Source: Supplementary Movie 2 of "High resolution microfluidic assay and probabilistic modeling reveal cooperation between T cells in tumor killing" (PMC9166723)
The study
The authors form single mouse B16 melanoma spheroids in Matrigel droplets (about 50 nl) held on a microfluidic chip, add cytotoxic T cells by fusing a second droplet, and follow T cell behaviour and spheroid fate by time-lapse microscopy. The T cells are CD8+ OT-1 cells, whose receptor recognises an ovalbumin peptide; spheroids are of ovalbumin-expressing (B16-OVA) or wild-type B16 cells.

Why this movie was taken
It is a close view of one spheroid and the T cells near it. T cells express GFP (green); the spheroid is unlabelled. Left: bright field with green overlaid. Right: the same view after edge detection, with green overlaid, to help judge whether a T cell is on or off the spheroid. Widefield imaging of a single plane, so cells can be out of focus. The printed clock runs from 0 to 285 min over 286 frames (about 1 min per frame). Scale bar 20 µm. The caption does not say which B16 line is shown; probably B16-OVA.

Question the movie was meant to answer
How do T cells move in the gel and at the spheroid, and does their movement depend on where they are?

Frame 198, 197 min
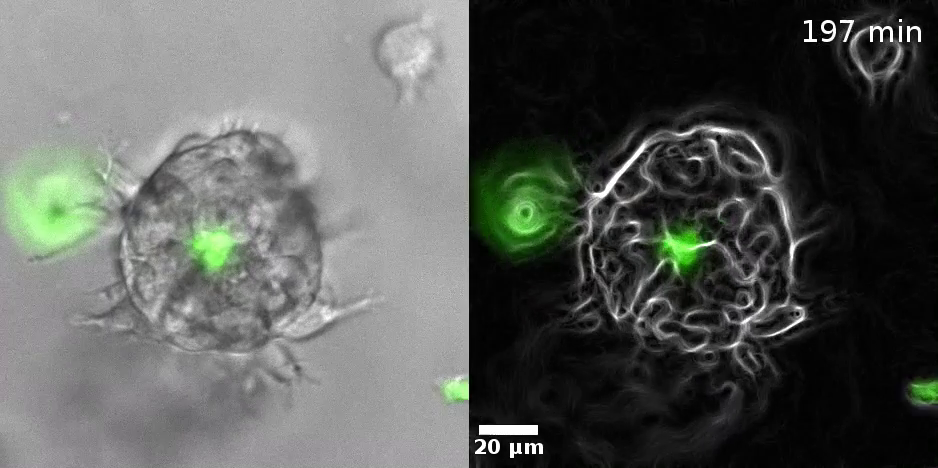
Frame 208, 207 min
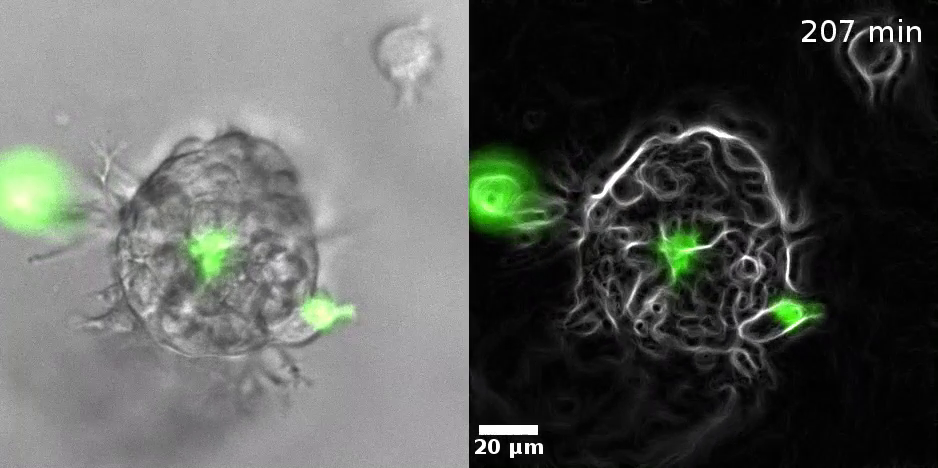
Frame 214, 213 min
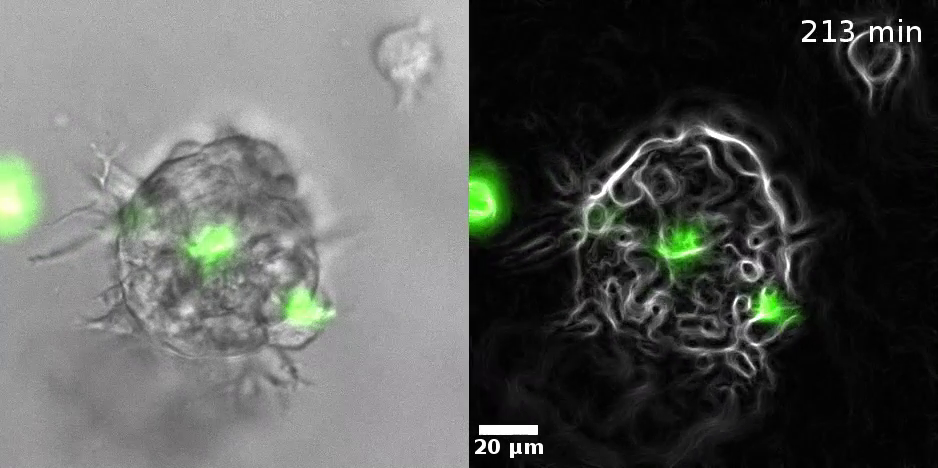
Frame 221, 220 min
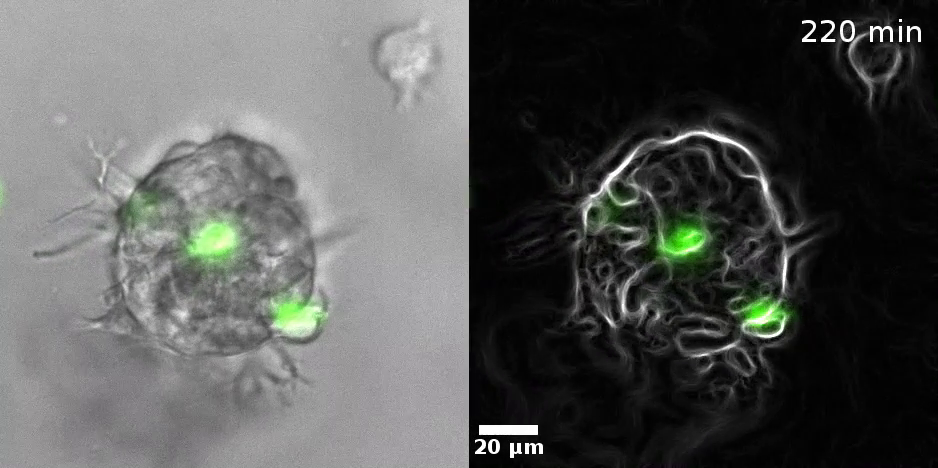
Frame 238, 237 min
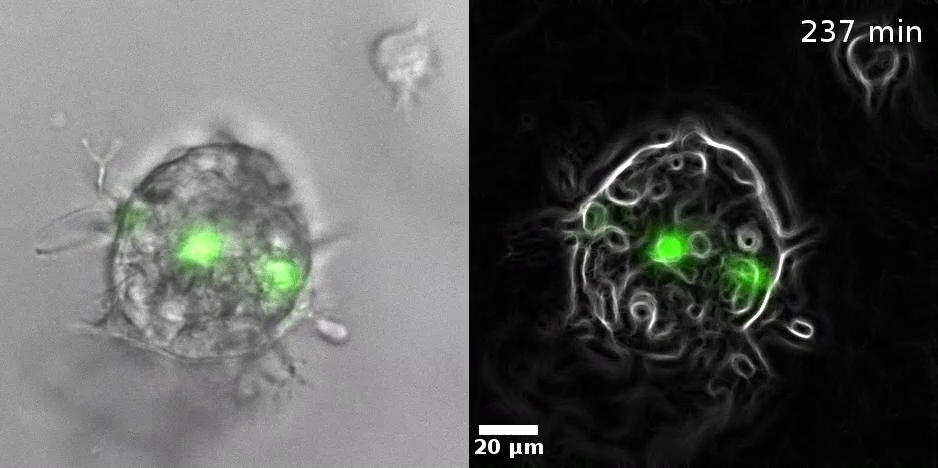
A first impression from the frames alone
A melanoma protrusion collapses into a bulb-tipped stalk during and just after a T cell visit. Seen: this process is long and lobed before contact (about 171-203 min). The T cell reaches it at about 202 min, and the lobe becomes compact by 218-220 min. As the T cell leaves at about 228 min a thin stalk remains outside, and its rounded tip swells and turns paler by about 256 min. Established: process retraction and blebbing can follow cytotoxic injury, but also ordinary contractility. Inference: the order in place and time makes this the best local candidate for a T cell effect, including a sublethal one in which a cell loses a process without dying. Other processes retract without any visible T cell, so coincidence is possible.

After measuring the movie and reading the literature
A tumour spike shrinks, then a bleb regrows
In one event, a thin spike on a small tumour ball began to shorten slightly before a T cell visibly touched it, vanished while the T cell crawled over it, and was followed by a new bubble-tipped outgrowth at the same place; whether the T cell caused this was not tested.

Untested first: no calcium, membrane-damage or death reporter was imaged, the B16 line is not stated, and there is no matched wild-type movie at this magnification. Cause therefore cannot be told, from one event.

What is seen is real, but the first description joins two separate things. Over 40 minutes a melanoma cell at the lower right flank pushes a slender process into the gel, to 42.5 um from the lobe base. A T cell touches at about f203-205, crawls inwards with its tail along the stalk and sits on the lobe, which rounds up. By f219-225 the edge lies at 21-22 um and nothing protrudes. From f225-227 a new knob appears beyond this bare edge and grows into a stalked bulb while the T cell is moving off. It is an outgrowth, not the collapsed remnant, and carries no T cell GFP.

The timing is less clean than claimed. The tip fell by about 3 um before the T cell was in view and stood at 34 um when the nearest green was 8.5 um away. The upper spheroid was also bulging at f193-200, with a steady free cell. The bulb grows in one-minute jumps, as blebs do. One of two stalked bulbs in this movie arises with no T cell seen on it. Of three followed contacts between a T cell and a process, only this one gave prompt loss and a bulb; the others are f1-10 here and a departure in Movie 4. One wild-type process in Movie 3 rounds up over about four hours.

Against my reading: the steepest apparent loss coincides with the T cell's passage, though those readings include the T cell's body; the bulb is born where it had been; the process visited at f1-10 did shorten by an apparent 8 um at about 45 min, with a T cell next to it; wild-type retraction is far slower, with T cells passing close by; and T cells already on the spheroid spoil the top bulb as a control. A mechanical drag or a sublethal hit stays possible.

The parts of the paper checked (text by keyword, Figs 2-4, supplement) do not describe it; Figs 1, 5 and 6 were not opened. The nearest opened paper, PMC8410835, shows sublethal CTL damage with reporters. What is left as new is one shape sequence. I judge ordinary process turnover and blebbing most likely, and interest low.

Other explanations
R1. Sublethal cytotoxic hit causing rounding then blebbing (about 20%). For: place and order; the bulb starts about 20 min after contact, keeps changing 50 min after the T cell leaves, and is not shed by f286; the process also shortened about 35 min after the f1-10 visit. Against: onset before visible contact, a second bulb without seen contact, 2 of 3 contacts without prompt collapse. No reporter; B16 line not stated.
R2. Mechanical drag or compression by the T cell, then re-extension (about 15%; may combine with the above). For: the tail lies along the stalk at f205-215 and the stalk goes with it. Against: the first shortening at 20 um or more; does not itself explain stepwise bulb growth.
R3. Focus or plane change (about 4%). For: bulb blurred at f225-228. Against: steady free cell.
R4. T cell fragment (about 1%): no GFP.
R5. Spheroid-wide response to the T cells already on it (first one since about f25-30): not excluded, not separable here.

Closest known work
PMC8410835 (opened, keyword passages only; abstract) is the nearest opened paper: additive cytotoxicity, sublethal perforin pores, nuclear rupture and DNA damage after serial CTL visits, with reporters. Same: CTLs visit tumour cells and leave survivors. Differs: the passages returned do not mention process loss or blebs. What is left as new is only one unreplicated shape sequence with no proof of injury.
Abstract only: PMC9337749 (bleb formation by actomyosin contraction; no T cell needed), PMC8253594 (leader blebs in melanoma, confined single cells), PMC8942371 (protrusion-retraction cycles), PMC10384826 and PMC13670589 (CTL killing of B16; process retraction not mentioned in the abstract openings).

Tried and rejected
'Bulb is the stalk's remnant': rejected, edge bare at f219-224. 'Bulb is T cell debris': rejected, no GFP. 'Focus or stage jump explains f256': not supported. Bulb area and width segmentation: failed, jumped between bulb, lobe edge and halo; only tip position is used. WT process as contact-free control: weakened, T cells pass close at about f25-31 and one overlaps the lobe at f301, so the later bubble there does not count. Left-flank processes shortening at f245-260: weakened by an out-of-focus T cell at their base. The claim that the f1-10 visit was harmless: narrowed, since the process did shorten later. First script failed on a missing module.

